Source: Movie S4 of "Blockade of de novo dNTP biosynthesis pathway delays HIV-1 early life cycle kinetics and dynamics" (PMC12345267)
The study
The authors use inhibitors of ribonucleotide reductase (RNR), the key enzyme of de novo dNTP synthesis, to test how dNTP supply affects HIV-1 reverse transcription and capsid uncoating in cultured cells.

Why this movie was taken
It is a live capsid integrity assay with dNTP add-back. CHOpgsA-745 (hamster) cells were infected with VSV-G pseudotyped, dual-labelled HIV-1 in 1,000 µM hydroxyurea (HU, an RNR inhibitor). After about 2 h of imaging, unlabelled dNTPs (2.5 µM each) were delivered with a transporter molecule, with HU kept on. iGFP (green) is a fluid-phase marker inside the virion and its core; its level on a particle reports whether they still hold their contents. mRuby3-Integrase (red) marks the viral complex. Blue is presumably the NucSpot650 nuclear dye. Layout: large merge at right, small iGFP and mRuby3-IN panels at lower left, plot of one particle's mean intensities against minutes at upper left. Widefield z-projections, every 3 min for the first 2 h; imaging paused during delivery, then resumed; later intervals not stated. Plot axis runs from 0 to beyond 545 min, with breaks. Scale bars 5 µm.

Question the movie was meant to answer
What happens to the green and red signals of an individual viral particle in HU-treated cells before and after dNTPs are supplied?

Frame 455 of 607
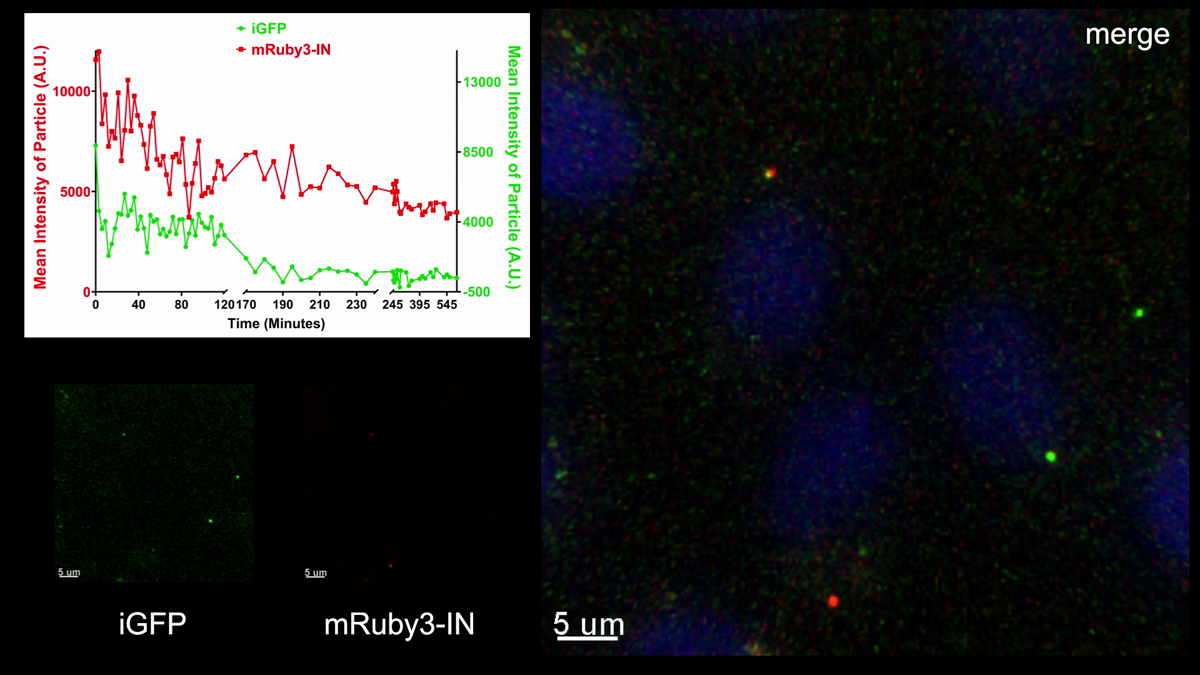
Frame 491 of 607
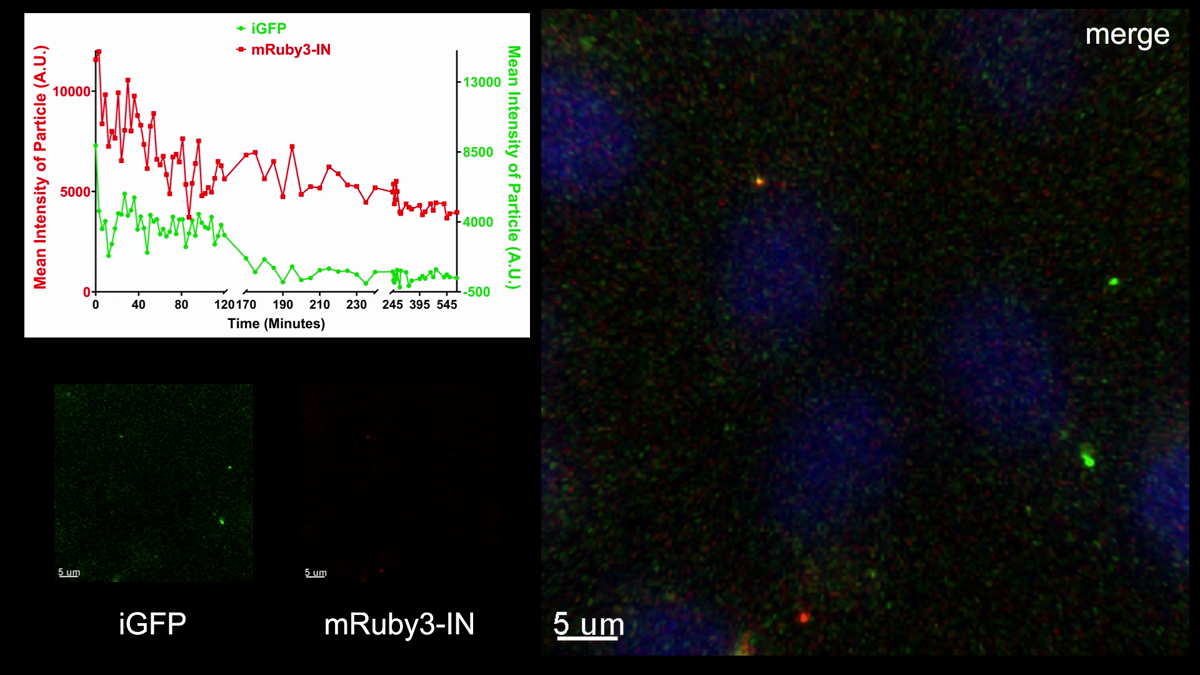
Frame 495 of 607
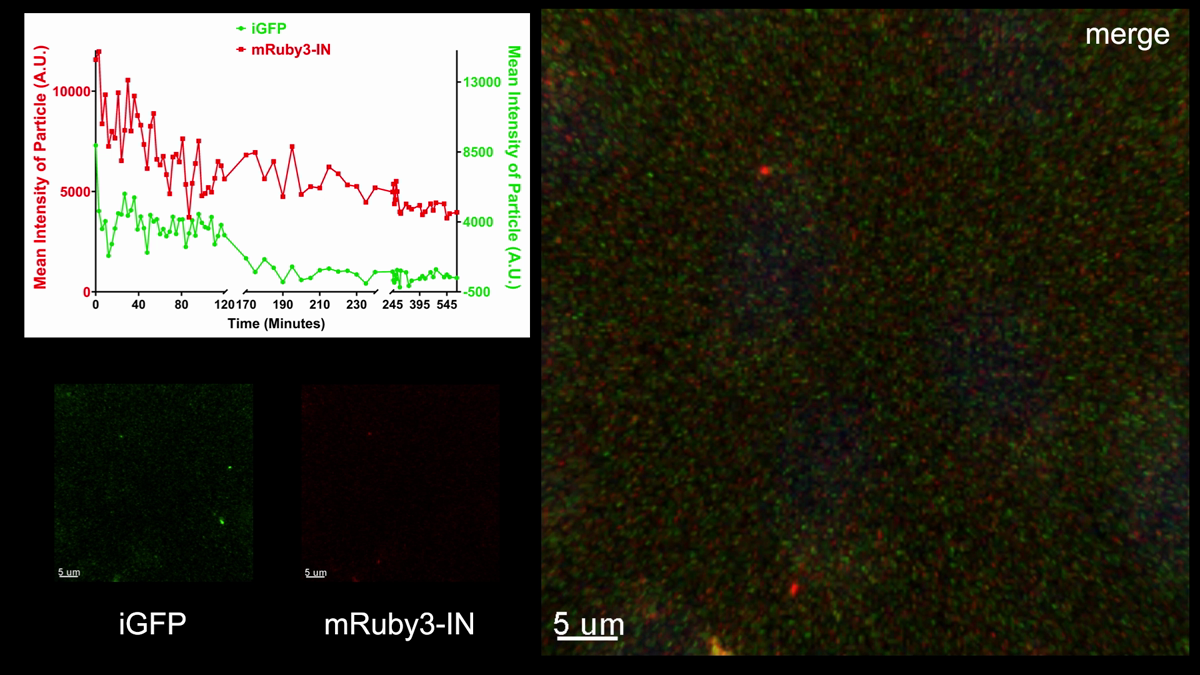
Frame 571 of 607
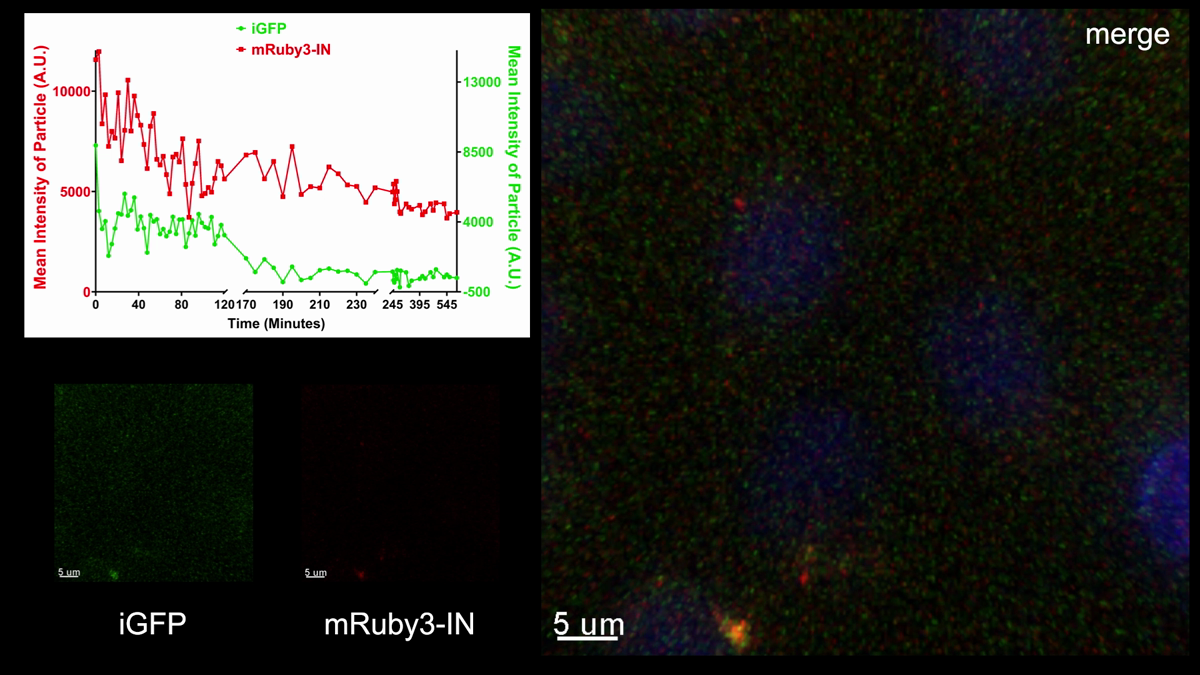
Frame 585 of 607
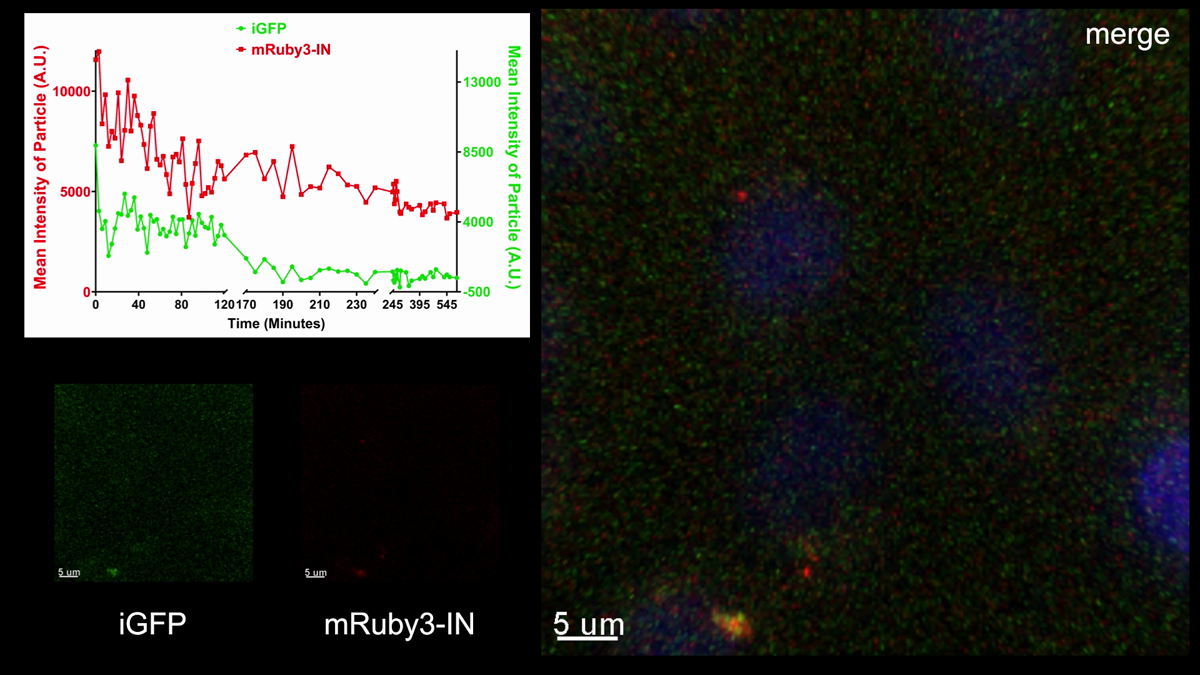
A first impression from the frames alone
The core loses trapped iGFP but keeps mRuby3-IN, and is outside the nuclear outline both before and after. Seen: iGFP and mRuby3-IN overlap at the last hydroxyurea time point. At the first point after delivery only mRuby3-IN stands out, at nearly the same place outside the nuclear outline. Known: loss of sealed fluid marker with retained integrase is the expected pattern for capsid breach. Inference: restored reverse transcription may have opened the shell in the cytoplasm, next to the nucleus. Prolonged dNTP starvation could decouple opening from nuclear entry, so that a delayed, primed core ruptures wherever it is when dNTPs arrive. The pause is unimaged, so an excursion or a change of particle is possible.

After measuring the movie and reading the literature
Core's green loss coincides with other green losses
In this movie one of one tracked HIV-1 core loses most of its trapped green marker across the unimaged dNTP-delivery pause while keeping its red integrase label beside the nucleus, as the paper already shows, but two of two bright unrelated green spots vanish in the same pause, so the movie alone cannot say that dNTPs opened the core.

What cannot be settled comes first. To say that returning dNTPs opened this core, one needs the same pause with transporter alone, with an RT inhibitor, and under HU alone past 120 min, plus imaging through the gap. None is available here. The one internal check available, the fate of other green spots, went against the claim.

The observation itself holds for the one tracked core. Its green rises above noise at 41 of 41 time points before the pause and at 0 of 10 after. The red integrase label stays, 158 before and 147 after, about 1 um from where it was. Background doubled, so I re-inserted the old green spot into the new images. At half brightness it would always have been found; at 0.3x or less it would often be missed. Most of the green has gone, not provably all, and the movie's plot puts the first post-pause value at about half the last HU value, although the legend calls the loss complete.

In projection the spot is outside the nuclear stain before the pause and at the first points after it where nuclei can be outlined. It then lies at the rim, and a faint red dot overlies the nucleus at about 10 h. At the very first post-pause point the nuclei are too dim to outline.

This is the paper's own example. Fig 7a arrows this particle and Fig 7b plots it. The site is not new for these cells: the authors hold that uncoating starts in the cytoplasm, and untreated cores also lose green outside the outline in Movie S1 and Fig S6a. Starvation therefore need not have moved the site. An HU-treated core in Fig 5a even overlies a nucleus with its green kept. Others link viral DNA synthesis to capsid loss in the cytoplasm.

The caution is that green-only spots were present at 41 of 41 points before and 0 of 10 after, with the core masked out. Both bright ones at the last HU point were lost, with one weak possible remnant. They may be virions outside the cytosol, and similar spots also fade without delivery in Movies S1 and S3, so this does not prove an artefact. It does mean that green loss in the gap was not special to the tracked core. In Fig 7c, 7 of 8 losses fall at the end of the unimaged bar, and a single delivery did not significantly restore infectivity.

Conclusion: green loss with red retained is confirmed, n = 1, and already reported. Breach beside the nucleus is plausible. Its cause is untested.

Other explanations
1. Delivery step affects green directly (wash, quenching, exposure or focus change, membrane damage), about 25%. For: green-only spots 41/41 to 0/10; green and red background about doubled and nuclei dimmed. Against: red spots and the red/green edge aggregate persist; bystanders carry no visible IN and may be extracellular or endosomal, lost by a route not open to a cytosolic core; green-only spots also fade in Movie S1 and S3 with no delivery (by eye), so their loss is not specific to delivery.
2. Slow opening under HU independent of dNTPs (contained in 'opening'), about 25%. For: no HU-only record past 122 min in the movies; 3 inhibitor-treated events did lose integrity within 120 min in Fig 5f. Against: the plotted green is roughly flat from about 20 to 120 min.
3. Green hidden by background, with no real loss: under 5% (spike-in). A residue up to about 0.3x remains possible.
4. Change of particle or excursion into the nucleus: about 7%. Nearest other established red spot is about 400 px away; position and red contrast match.
5. Core above or below the nucleus, or in a pore: not testable in a 2D projection with a chromatin dye.
Percentages overlap and are judgement, not measurement.

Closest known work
Nearest, opened: PMC12345267 (source, passages and figures): same particle, same event, same reading. What is left over is only the projected site, visible in Fig 7a but not scored, and the bystander green loss, which is a caution and not a biological finding.
PMC7693591 (opened, passages): in cell lines and macrophages, loss of a capsid marker occurs early in the cytoplasm, promoted by vDNA synthesis, and at the nuclear envelope; raising dNTPs by SAMHD1 depletion leaves fewer stable cores. Same link of dNTP supply to opening outside the nucleus; differs in marker (CDR) and has no acute add-back.
PMC8618418 (opened, passages): review of iGFP assays, noting iGFP kept until after nuclear import in other work.
PMC8466977 (opened, passages): review; its abstract describes capsid breakage from reverse transcription.
PMC4994286, PMC10832047 (search abstracts only): RT inhibition delays uncoating; fluid-marker loss precedes lattice loss.
Mamede et al. 2017 PNAS (not opened; cited): same assay, early cytoplasmic loss.

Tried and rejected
Background masking as the whole cause: rejected by spike-in. Focus loss as the whole cause: unlikely, red kept, though nuclei dim sharply. My first count of very bright spots (41/41 and 0/10) could include the tracked core; repeated with the core masked and green-only spots required, it gives the same 41/41 and 0/10. A bright red/green spot at the edge aggregate's place reappears at 1/10 late points and is not green-only. Bystander spike-ins are found 100% at 0.3x and above and 46-86% at 0.2x, so the bystander loss is not background masking. Automated tracking in Movie S1 failed after frame 121; Movie S1 rests on eye inspection, and I did not match its particle to Fig S6a.

